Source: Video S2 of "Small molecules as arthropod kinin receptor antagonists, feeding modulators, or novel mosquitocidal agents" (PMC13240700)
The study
The authors test small molecules on the Aedes aegypti receptor for kinins, neuropeptides that act on the insect hindgut, and on mosquito gut, feeding and survival.

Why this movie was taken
It is an example from the ex vivo hindgut contraction assay. Gut tissue from a non-blood-fed adult female, 3-5 days old, lies in a drop of Ringer's saline under paraffin oil. It received the candidate antagonist SACC-0048555 ("8555", 100 µM) for 5 min, then the kinin agonist analog 1728 (10 µM). Video S1 is the agonist-only control. Labels mark midgut, hindgut and M. (Malpighian) tubules. This is colour video through a stereomicroscope, with no fluorescent reporter; the pink is staining by the purple compound. One view is shown; a legend present in the last frame gives magenta as "Area of movement", an EthoVision XT 17 overlay marking pixel changes between frames. Methods state 30 s of filming after 1 h with agonist; the caption says 5 min and also "tick midgut", apparently an error. No clock or scale bar.

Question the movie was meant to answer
How much does the hindgut move when given this compound before the kinin agonist, and where is movement detected?

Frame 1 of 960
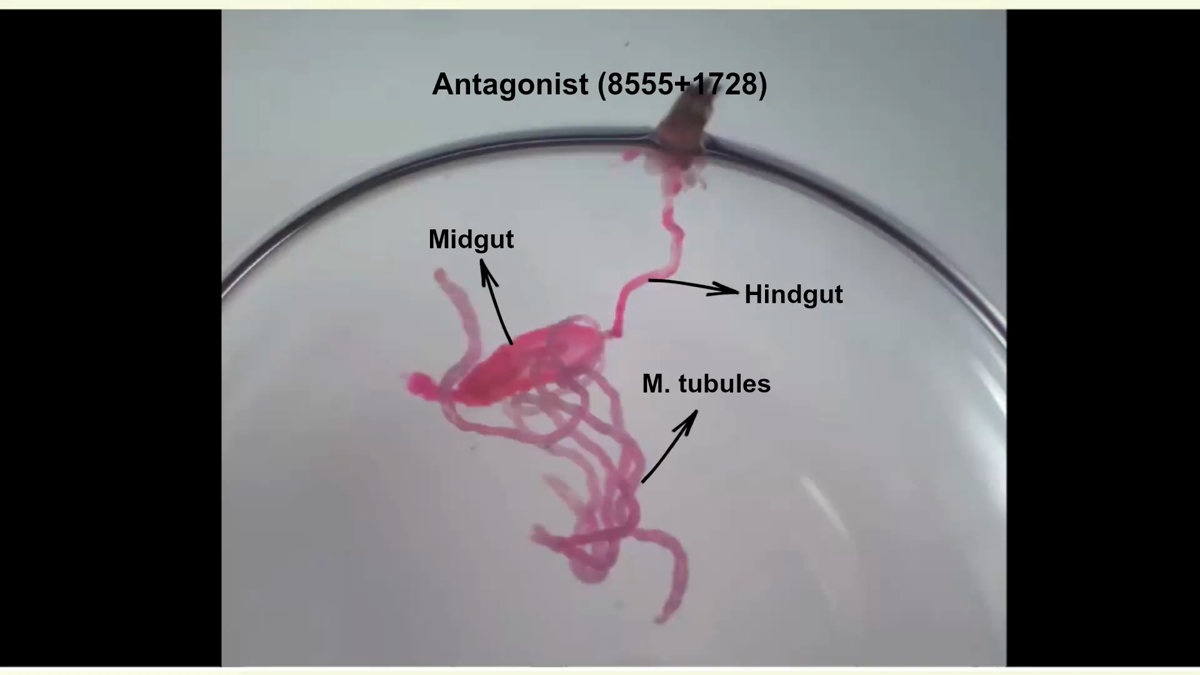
This is the isolated gut of a female *Aedes aegypti*, kept working in saline without the rest of the body. The midgut, which digests and absorbs, leads into the narrow hindgut. The hindgut still reaches a dark piece of tissue at the drop's edge, probably the tip of the abdomen with the rectum. The Malpighian tubules, which secrete primary urine, trail free as a tangled bundle.

Visceral muscle around the hindgut moves urine and waste toward the anus. In *Aedes* its contractions arise in the muscle itself and can go on in isolated gut (PMC7255104). Kinins increase this activity through a G protein-coupled receptor, which in other work raises calcium inside the cell; in the tubules, the receptor sits in stellate cells and promotes fluid secretion (PMC12633732). The test is whether 8555, given first, stops analog 1728 from driving the hindgut muscle.

The preparation is already exposed to both compounds. Purple compound has stained midgut, hindgut and tubules alike, so it reached the tissue broadly, but staining does not show that it occupies the receptor. The hindgut is continuous, with a curve next to the midgut, a paler stretch in its middle and a sharp kink near the attached end. A single frame cannot tell whether its muscle is quiet or between contractions, and the bends may simply reflect how it was laid out.

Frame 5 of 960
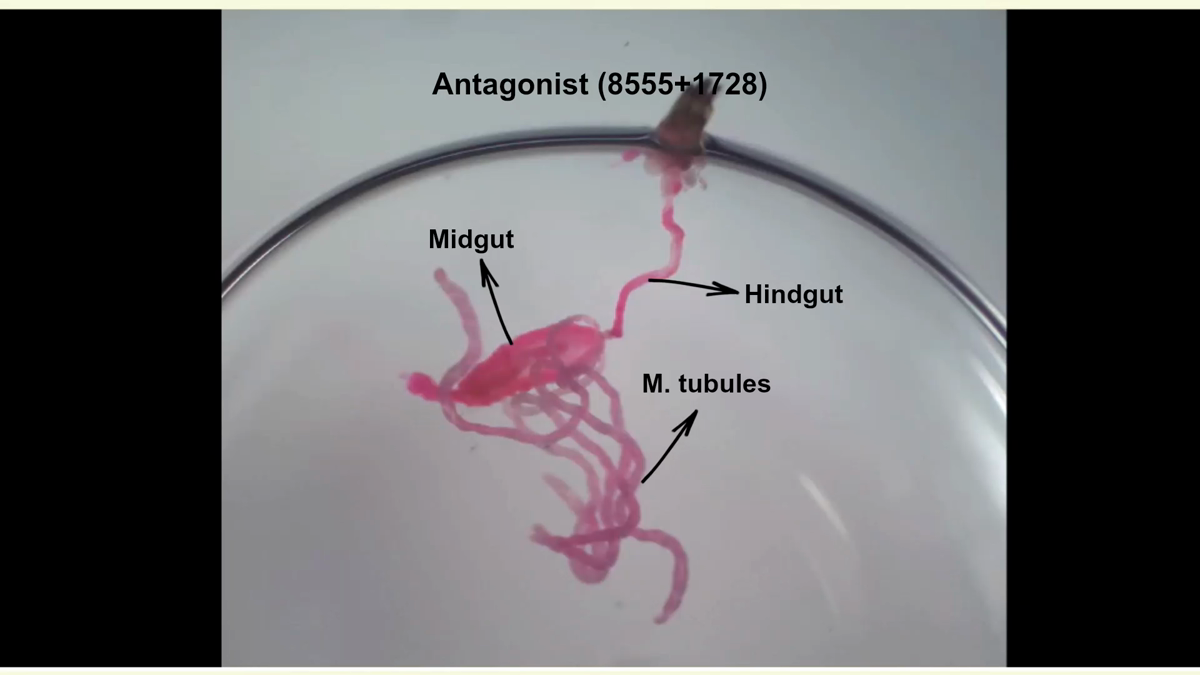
The hindgut muscle makes no visible contraction over these four frames. The tube keeps the same bends and width from the midgut junction to the tissue at the drop's edge, and neither the midgut nor the tubules are visibly pulled along.

This says little yet about whether 8555 blocks the kinin response. If the 960 frames span the stated 30 s of filming, the interval is only about a tenth of a second, whereas visceral muscle in insect guts generally contracts and relaxes over a second or so. Even an active hindgut could look still for this long. The unchanged bends could reflect relaxed muscle, a pause between contractions or a steadily held tone, and only a longer stretch of the movie can separate these.

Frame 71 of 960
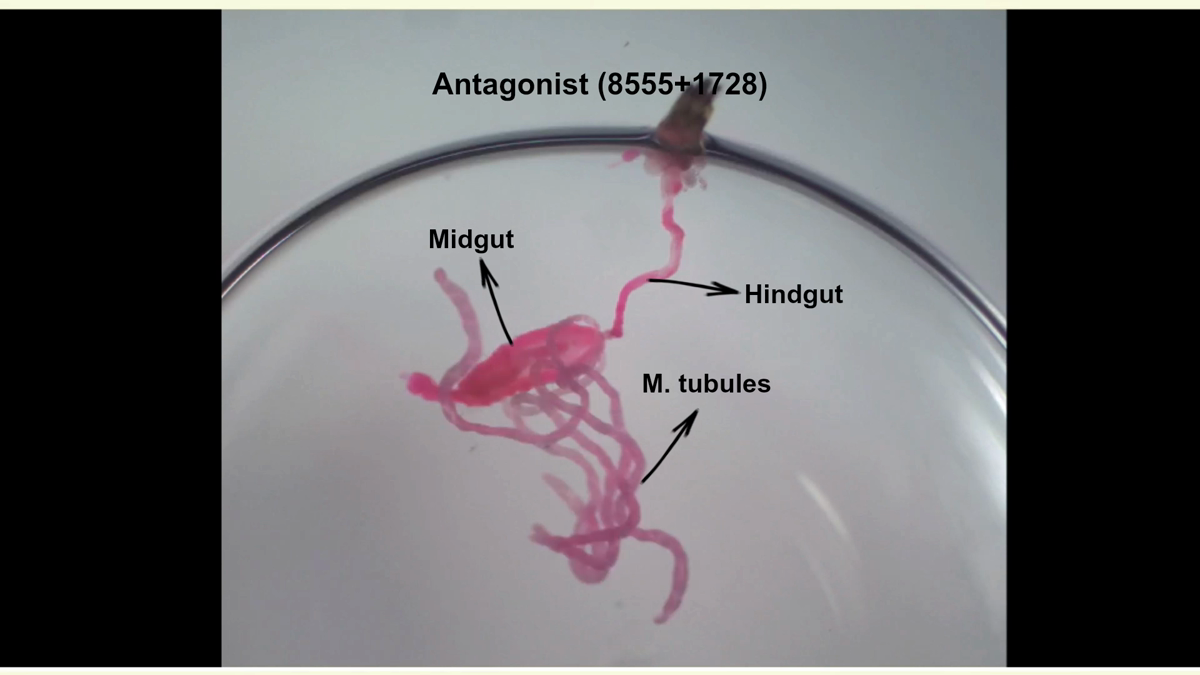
The hindgut has not visibly moved. Its bends and width are the same at each moment, no ring of narrowing travels along it, and the midgut and tubules stay in place. For most of this stretch, however, nothing in the scene changes at all, not even the shimmer at the drop's edge, which appears only at about 1.8 s if the movie spans the stated 30 s. The opening is therefore probably a held picture, and only the last half second or so is evidence about the living muscle.

That is too short to say much. An active hindgut could easily pause for half a second, so the muscle may be resting, holding a steady tone or between contractions. The stillness so far neither supports nor weakens the idea that 8555 keeps the kinin receptor from driving the muscle.

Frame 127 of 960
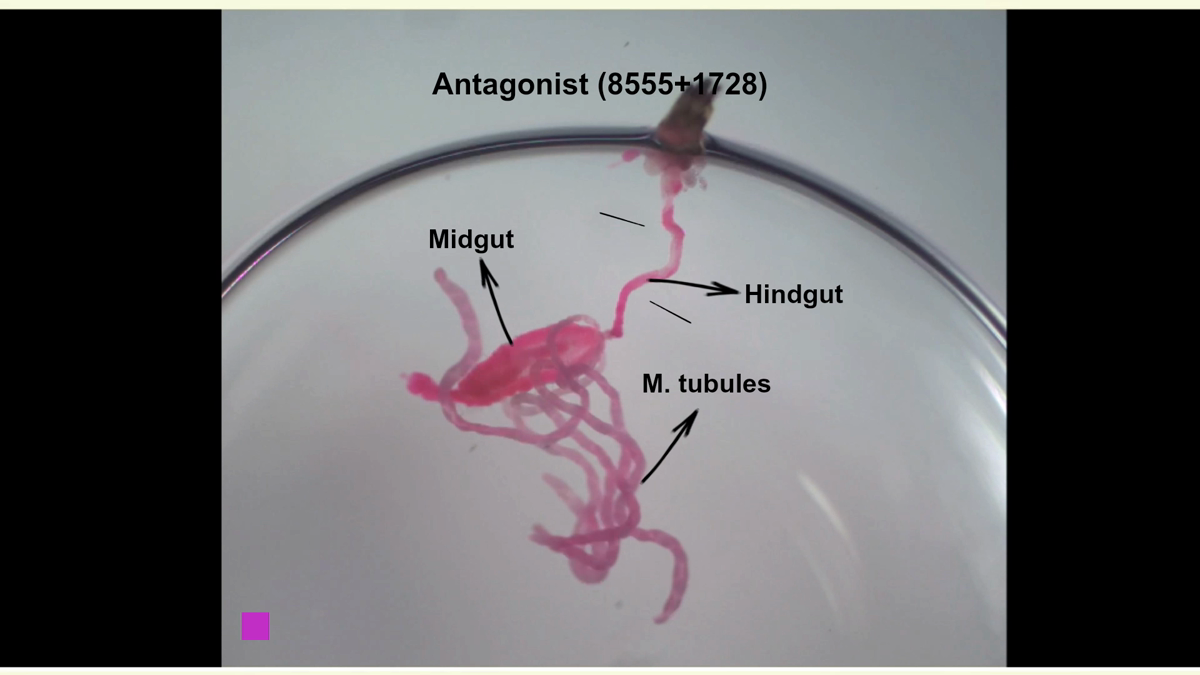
The hindgut muscle stays quiet for another 56 frames, about 1.8 s if the movie spans the stated 30 s, and this stretch is live footage. The tube keeps its width and bends throughout, and the midgut and tubules are not tugged. A contraction of ordinary visceral speed would have shown, so the muscle is resting, holding steady tone or in a pause of at least a couple of seconds. That is what blocked kinin signalling would produce, but a pause between infrequent contractions, receptor desensitization or general muscle depression would look the same.

The movement readout is already running, because specks of it come and go along the drop's edge. No muscle lies there, so they probably reflect a shimmer of the fluid boundary. None lies on the hindgut, which supports the quiet seen directly. The two thin lines appearing beside the hindgut are annotations being drawn, not anatomy.

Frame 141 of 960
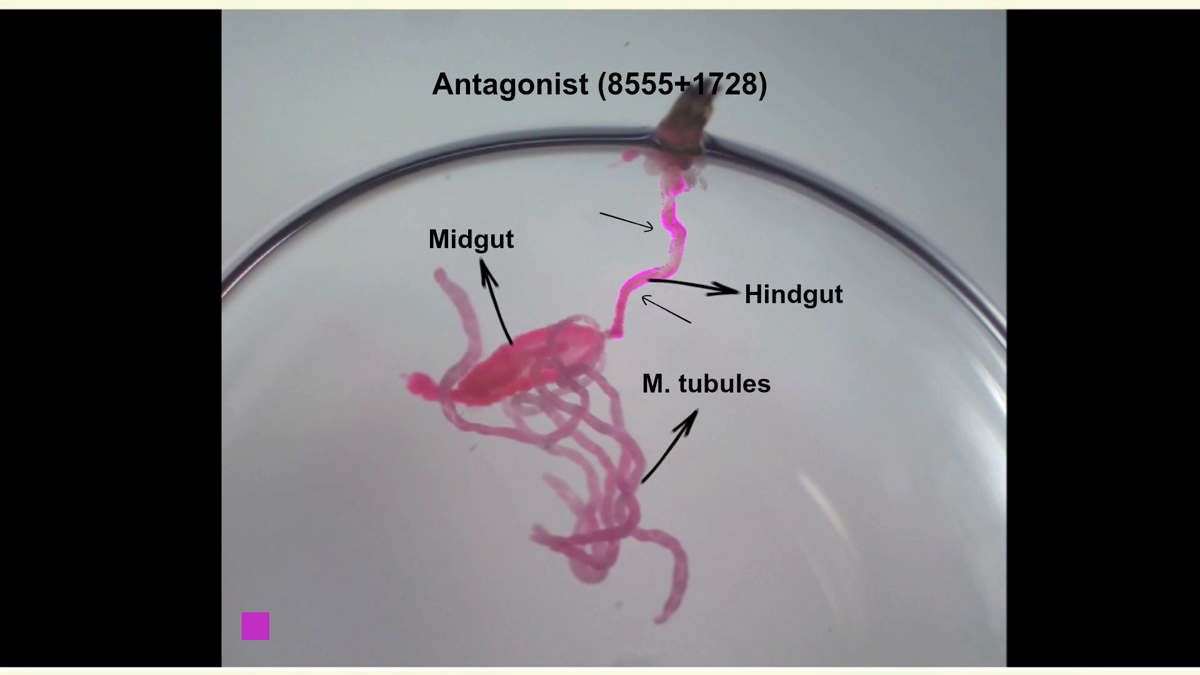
The hindgut begins to move. At about 4.2 s, if the movie spans 30 s, its end near the attached tissue starts to swing sideways, and the limb between there and the midgut starts to rise toward the attached end. The shift is still small, a tenth to a fifth of the tube's width, but it grows in the same direction from one picture to the next while the drop's edge, midgut and tubules stay put. A local, one-way start like this is probably a contraction of visceral muscle at or near the attached end, although no ring of narrowing is visible. Passive sway of the whole preparation would have carried the midgut and tubules along.

The movement signal marks nearly the whole hindgut from the midgut junction to the attached tissue, mostly along its walls, as a tube displaced sideways should. It agrees with the tissue movement, so 8555 has not silenced this hindgut completely.

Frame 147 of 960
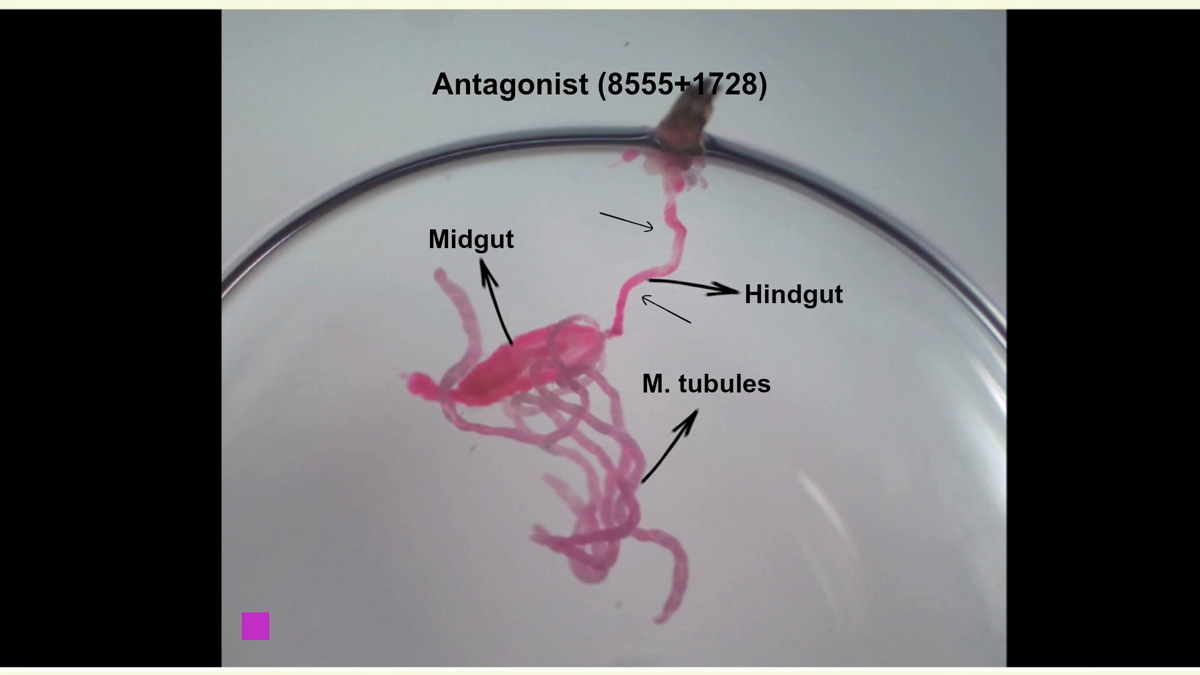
The hindgut is contracting, and this is its fastest phase. Over these six frames, about 0.2 s if the movie spans 30 s, the end near the attached tissue swings further sideways, from under half to about four fifths of the way from rest to the farthest position yet likely for so small a tube, and the limb between there and the midgut is drawn toward the attached end. The curve beside the midgut begins to lean the opposite way, while the midgut and tubules are not tugged. Muscle near the attached end is probably shortening and bending the tube, with the rest of the hindgut following.

The movement signal is at its most extensive and touches the soft tissue at the attached end, which itself shifts slightly. It is drawn for a single frame at a time while the tissue displacement persists between showings. The blinking is therefore how the readout is displayed, and each blink is not a separate contraction.

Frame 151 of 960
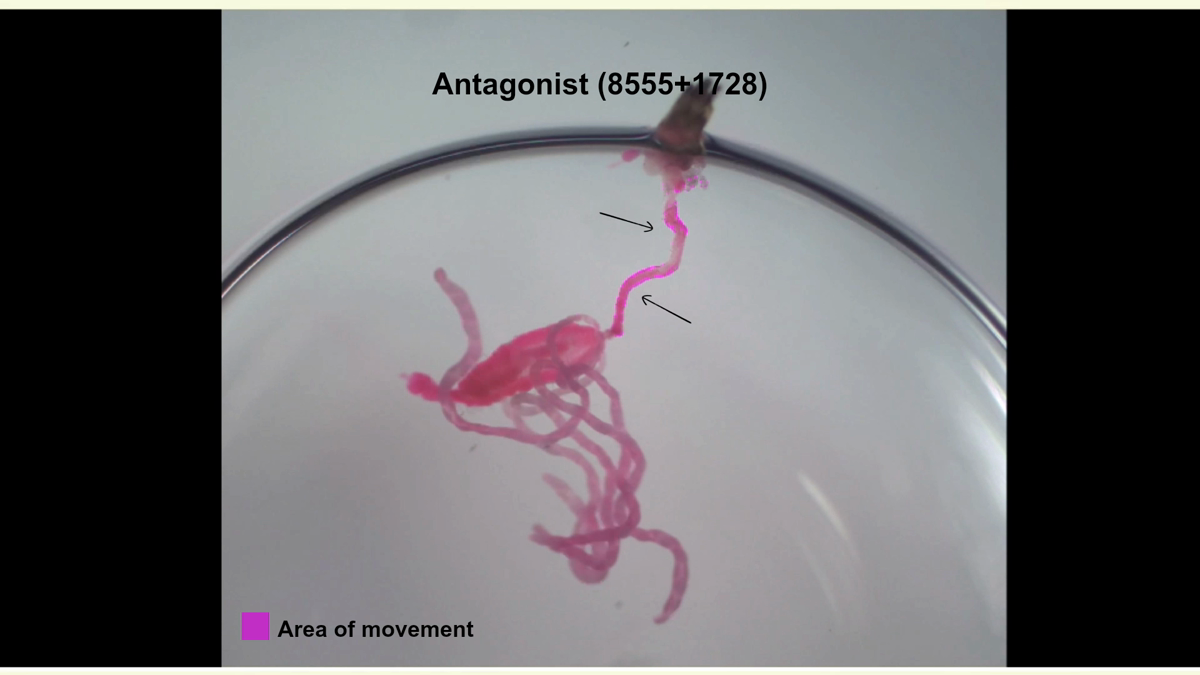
The hindgut continues the same contraction, more slowly now. Its end near the attached tissue moves a little further sideways, and the limb between there and the midgut is drawn closer to the attached end, so the tube looks more tightly bent than at rest. The shift follows smoothly from the preceding moments, which fits muscle shortening rather than a jump in the footage. The paler stretch in the middle was present from the start and is not a new change.

The movement signal outlines the wall of two stretches, next to the midgut and near the attached end, and largely spares the pale part between them. That part is moving mainly along its own length, and its walls stand out less from the saline, so it probably moves with the rest while changing fewer pixels. The midgut and tubules have not shifted, so the contraction is confined to the hindgut and too weak, or too slack in the line, to drag them.

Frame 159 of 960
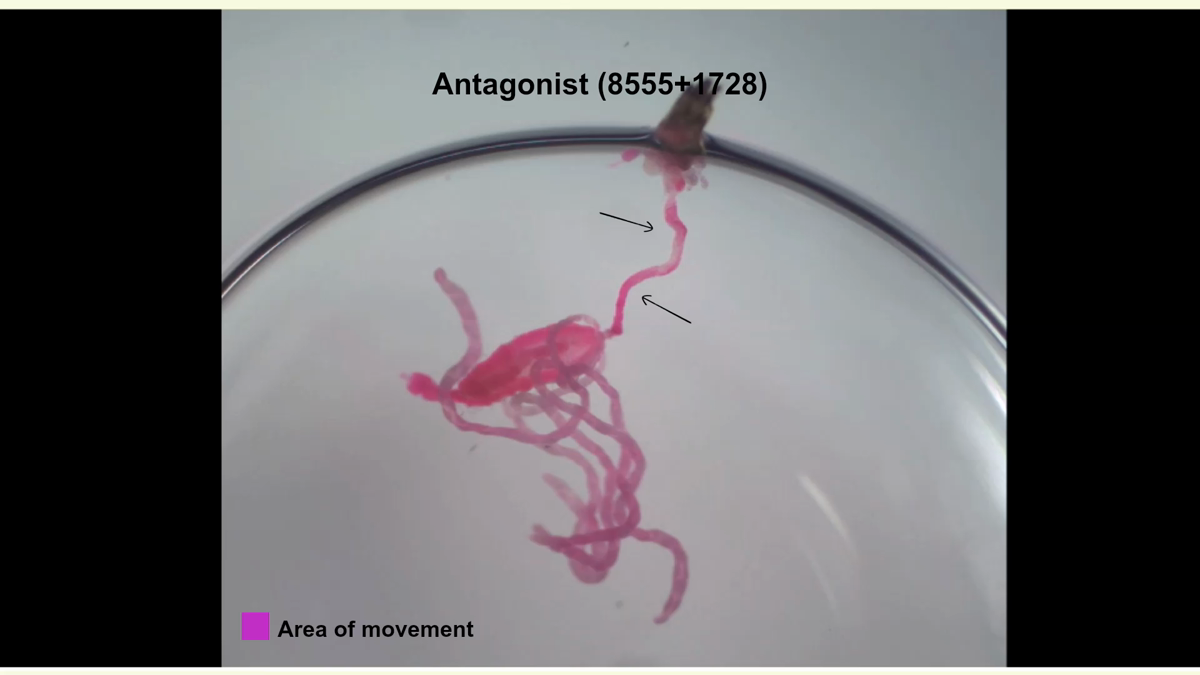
The contraction nears its peak. The hindgut's end by the attached tissue has almost stopped swinging, after moving about a third of the tube's width from rest, and the limb between there and the midgut creeps the last part of its way toward the attached end. The curve beside the midgut is still leaning the opposite way, so the far end reached its limit first and the stretch beside the midgut follows. Either the contraction spreads toward the midgut or the slack tube is pulled along late; the movement alone cannot tell these apart.

The movement signal shrinks as the tissue slows and marks the same two stretches, beside the midgut and near the attached end. It reports change between pictures, so a muscle that stays shortened gives little signal. Less signal here means less speed, not relaxation. Some hindgut contraction therefore persists under 8555 plus 1728.

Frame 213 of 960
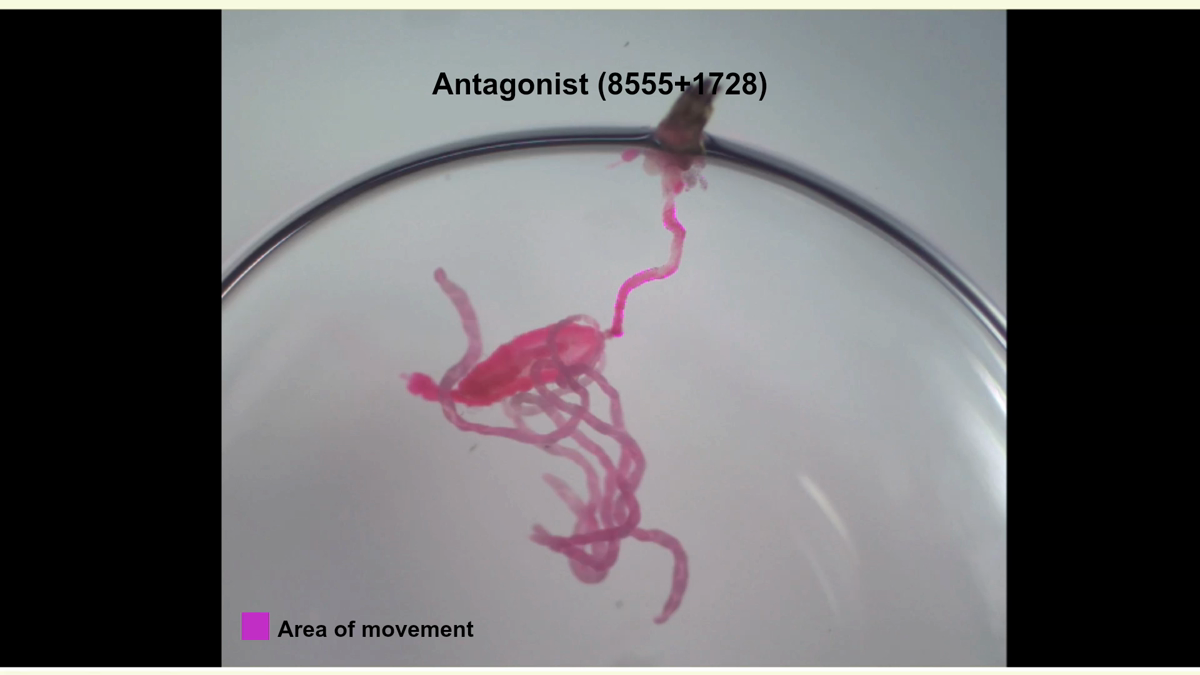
The hindgut completes its contraction and starts to relax. It holds its bent posture for about 0.6 s, if the movie spans 30 s, then from about 5.7 s the end near the attached tissue swings back and the limb between there and the midgut sinks away from the attached end. By the end of these 54 frames it has come back roughly 60% of the way. The stretch beside the midgut again lags, reaching its greatest lean as the far end is already returning.

The movement signal fits this cycle. It nearly disappears while the posture is held, leaving only the hindgut beside the midgut marked, then spreads over both stretches and some soft tissue at the attached end as the tube returns. The two spells of signal are therefore probably the shortening and the relaxation of one contraction. Its rise of about 1 s and slower return suit visceral muscle better than noise or sway. The midgut and tubules are not pulled, so it was a weak contraction, although how far 8555 weakened it cannot be read from this preparation alone.

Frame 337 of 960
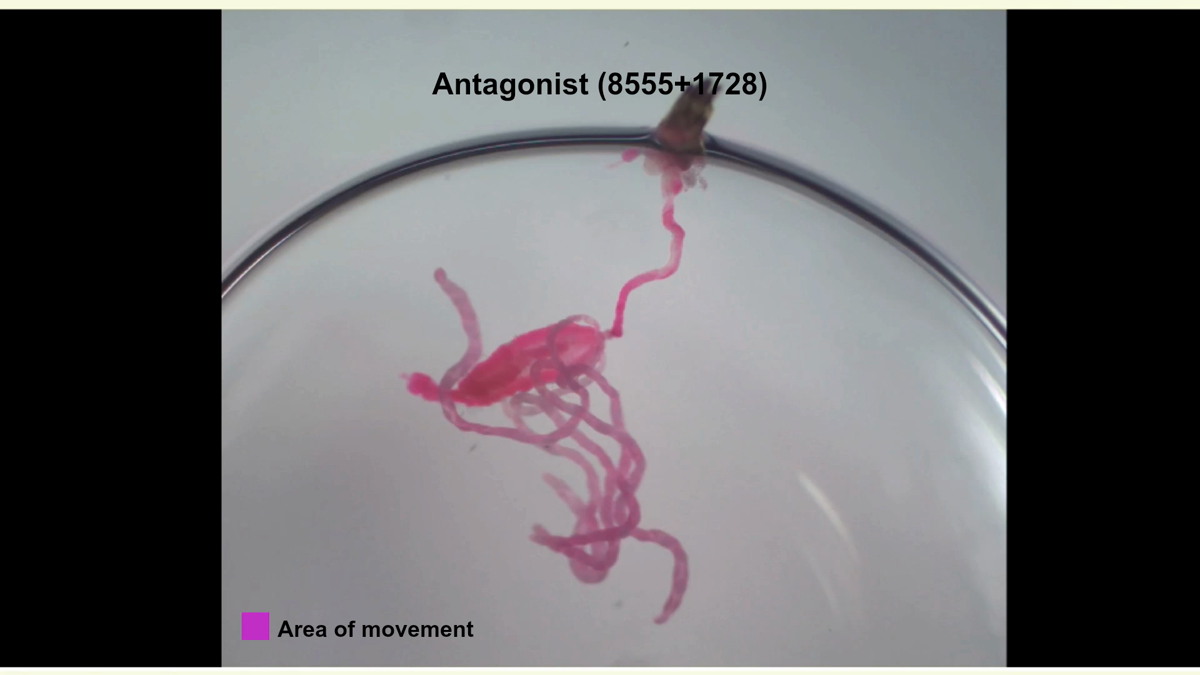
The hindgut muscle finishes relaxing and begins no new contraction. Over about 4 s, if the movie spans 30 s, the end near the attached tissue and the limb beside it drift slowly back, from about 40% of their earlier displacement to about 10%, and the tube regains nearly the shape it had before the contraction. The slow tail is probably muscle tone falling and the slack tube settling. The midgut and tubules are not pulled along.

The movement signal thins to slivers along the hindgut wall within the first second or so and is then absent, because the remaining drift is too slow to register. Specks keep appearing at the drop's edge, where there is no gut muscle, so detection is still running and its silence on the gut is real evidence of quiet.

A single weak contraction followed by a pause is what partial or strong block of kinin signalling by 8555 could produce. Desensitization, general muscle depression or a naturally slow rhythm would look alike.

